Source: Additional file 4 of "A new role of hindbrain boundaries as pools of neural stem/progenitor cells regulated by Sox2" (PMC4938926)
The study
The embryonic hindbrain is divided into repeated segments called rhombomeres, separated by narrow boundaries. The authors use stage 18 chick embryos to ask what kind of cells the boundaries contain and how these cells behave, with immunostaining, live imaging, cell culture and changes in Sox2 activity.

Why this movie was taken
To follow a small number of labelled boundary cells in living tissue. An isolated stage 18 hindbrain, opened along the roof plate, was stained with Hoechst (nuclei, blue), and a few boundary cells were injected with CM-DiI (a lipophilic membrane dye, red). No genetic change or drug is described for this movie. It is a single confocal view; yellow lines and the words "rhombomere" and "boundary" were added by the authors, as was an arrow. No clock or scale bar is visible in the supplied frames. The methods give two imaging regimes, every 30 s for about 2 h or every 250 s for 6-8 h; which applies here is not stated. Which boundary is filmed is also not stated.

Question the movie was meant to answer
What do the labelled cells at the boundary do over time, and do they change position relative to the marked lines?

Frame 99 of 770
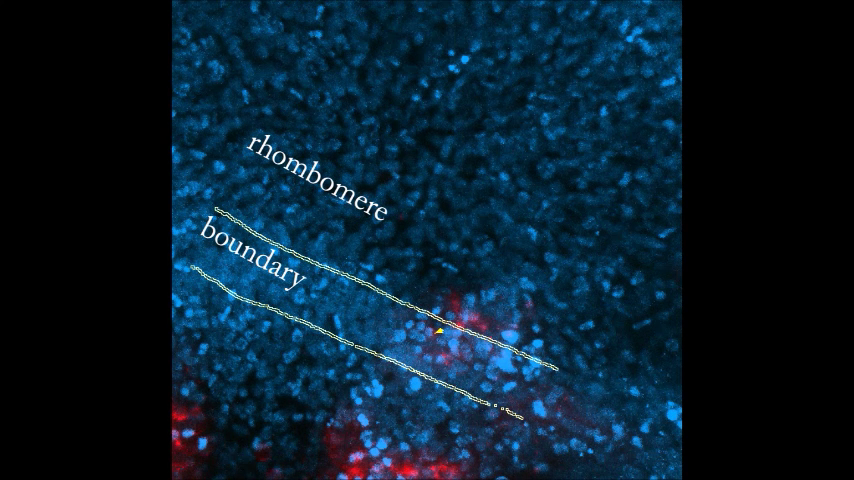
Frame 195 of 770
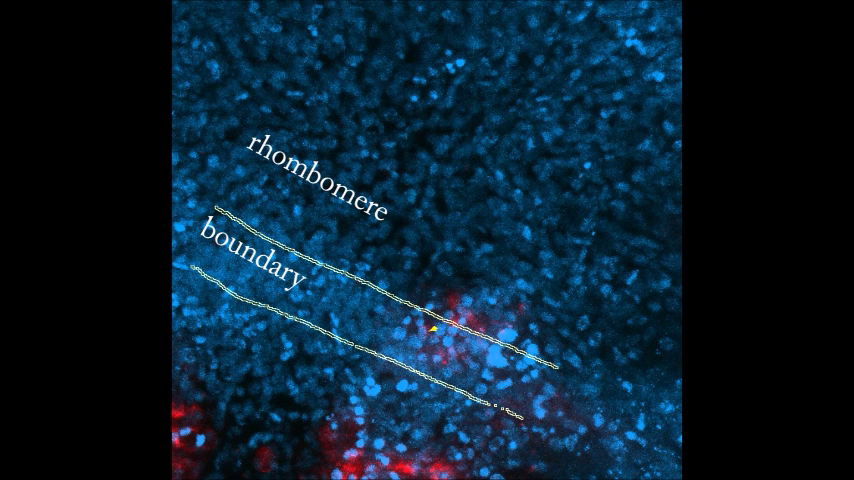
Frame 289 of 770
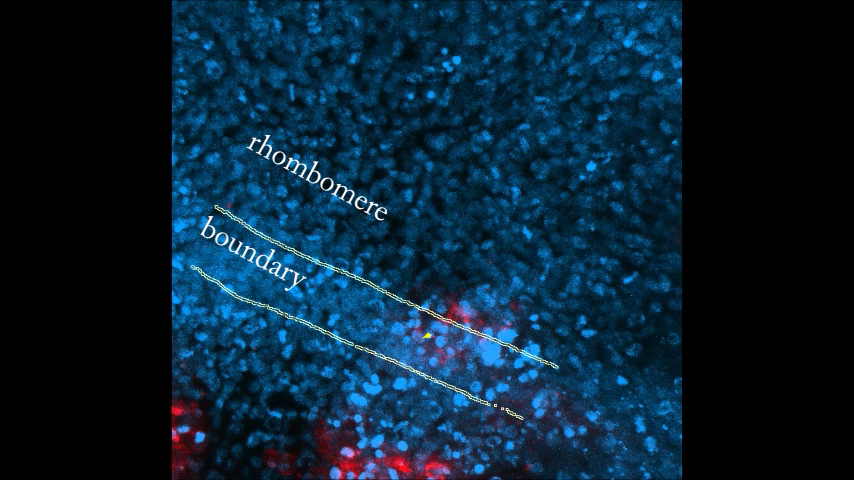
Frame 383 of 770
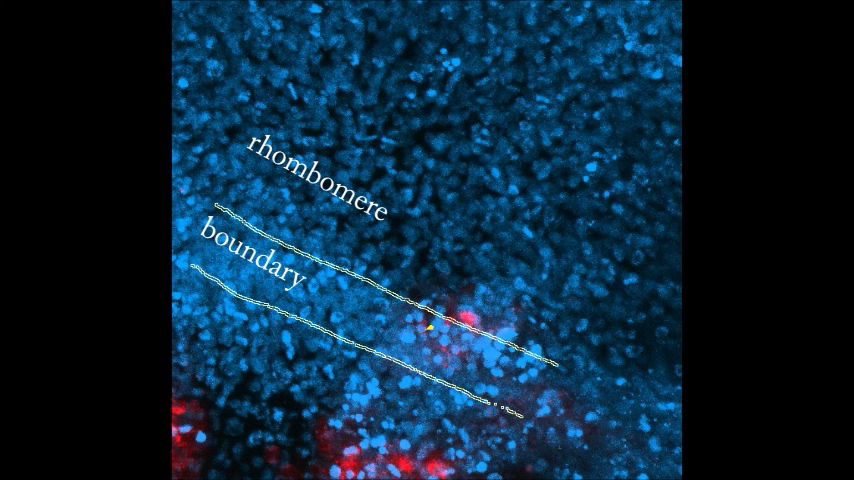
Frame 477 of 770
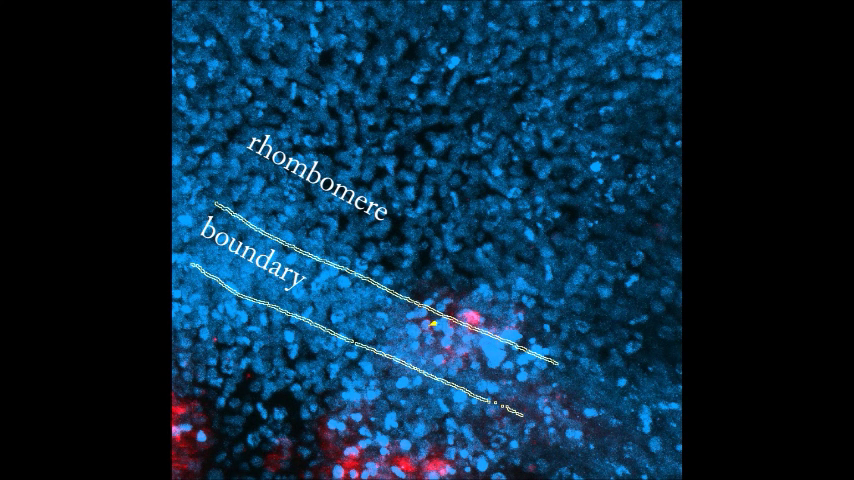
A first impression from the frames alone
CM-DiI signal changes from an outward streak to a compact body, then to a column reaching back into the boundary. Frames: from about 86 to 280 a labelled streak points away from the boundary into the rhombomere. By 344-387 the strongest signal is compact beside the line, and from about 571 to 753 it becomes a narrow column crossing back into the boundary. Inference: if this is one cell, it may withdraw an outward process, round up and re-extend inward, reversing its polarity and going the opposite way to the arrowed cell. Identity between streak, compact body and column is not proven, and a tilted neuroepithelial cell passing through one optical section could look similar.

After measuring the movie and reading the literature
One labelled cell body shifts inward at boundary
In one movie of a chick embryo hindbrain, one dye-labelled spot beside a segment boundary changes from a ball to a narrow column and ends about one nucleus-width farther into the boundary, but a single optical slice cannot show whether the cell changed shape, reversed direction or merely slid through the slice.

What cannot be settled comes first. This movie is one optical plane with no stated time step, so no measurement here can show whether a cell reversed its polarity. The claim I keep concerns one object in one movie.

From about frame 341 a bright membrane-labelled spot can be followed beside the boundary. It is a ball at 500-560 (elongation 1.19) and a narrow column at 700-735 (2.15), with area falling from 199 to 154 px. Its height hardly grows, so it narrows more than it extends. It also ends farther into the boundary than its surroundings: 0 of 60 nuclei trackable from frame 341 to 731 moved as far inward, and the same held for four other start frames. This is about one nuclear width. It is not a steady migration. Until frame 671 the body was unremarkable, with 15 of 86 nuclei moving more inward; most of the shift is one step between 671 and 703, when the spot dims and a faint arc stays behind. The comparison favours stable nuclei, because 53 of 113 could not be followed.

The earlier 'streak' is a loose cluster of labelled pieces around several nuclei. Its outer edge recedes, but nothing links it to the later ball. The proposed sequence of withdrawal, rounding and inward re-extension therefore lacks its first step.

My preferred account, at about even odds, is that one slanted cell body slid through the section, as cell bodies do in this kind of tissue. The ball brightened while three other labelled patches stayed nearly flat, so something local happened. One test came out weak: with an unbiased mask, nuclear stain in the body against its surroundings goes only from 1.05 to 0.83 and back to 0.93, so I withdraw the stronger version from a check. A handover between neighbouring labelled cells, division and a local focus change all remain possible. The paper's remark that nuclear shuttling is reduced at boundaries also counts somewhat against me.

The other dye movie shows no such sequence among about ten labelled bodies judged by eye; one lengthens outward and later looks shorter. The third movie has no membrane dye.

The source paper cites this file only for outward movement, and its DiI panels come from the other file. Process withdrawal and regrowth around division is known in human forebrain (PMC5290330). What is left is a single late inward step at a boundary edge, worth a z-stack but not a conclusion.

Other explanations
R1 (about 13%), one cell withdraws an outward process, rounds and re-extends inward. Seen for it: cluster edge recedes; later object continuous; 0 of 60 nuclei as far inward. Against: streak is a multi-blob cluster; little gain in height; apical and basal ends are never seen.
R2 (about 15%), handover between several labelled cells or pieces. For: pink neighbours and a boundary-side patch at 537-650; a 671-703 step with dimming at 687. Against: the bright spot remains connected through the step.
R3 (about 10%), mitosis or two daughters. For: rounded stage; two lobes at 619-657. Against: no condensed plate or separating pair seen in the body. The rounded stage (about 33 time points) is about 2.3 h at 250 s but about 16 min at 30 s, so duration does not decide.
R4 (about 12%), focus or tissue tilt changing for the region. For: mean blue 90->133->119; 53 of 113 nuclei lost to tracking; late local drift quickens (about 1 to 10.7 px in x over frames 641-739). Against: three patches stay flat at onset and 9 to 10 nearby nuclei stay trackable.

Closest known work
PMC5290330 (opened) is nearest to the first reader's idea: human forebrain neuroepithelial cells withdraw the basal process in mitosis (40 of 40), round up, and daughters regrow it. Same proposed order; differs in species, region, visible mitosis and view.
PMC5931692 (opened): somata round up apically, push neighbours sideways, and nuclei return basally; same kind of movement, mammalian cortex.
PMC4938926 (opened): source; same tissue; outward movement, outward division and still cells only; cites reduced interkinetic nuclear migration at boundaries, which counts somewhat against my explanation.
PMC2853563 (opened): mouse clones, some crossing near boundaries; end points, no live shape.
PMC10911165 (opened): later chick boundary work; no such sequence in passages read.
PMC2791877, PMC11659106, PMC4309187: abstracts in search only.
Left as new: one inward step of about one nuclear width at a chick boundary edge, n = 1.

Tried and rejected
A check ran out of memory, a check hit a library argument and a check was a display error; redone in checks. The idea that the drawn line's rise explains the crossing was rejected as the whole cause: nearby nuclei rose too, by 7.8 px on average across the axis; line and cumulative drift still differ by 3-7 px in mid-movie. My claim that nuclear stain clearly leaves the body was withdrawn after an unbiased mask. A steady inward migration was rejected: before frame 671 the body was ordinary among nuclei. Timing from rhombomere mitoses was inconclusive.

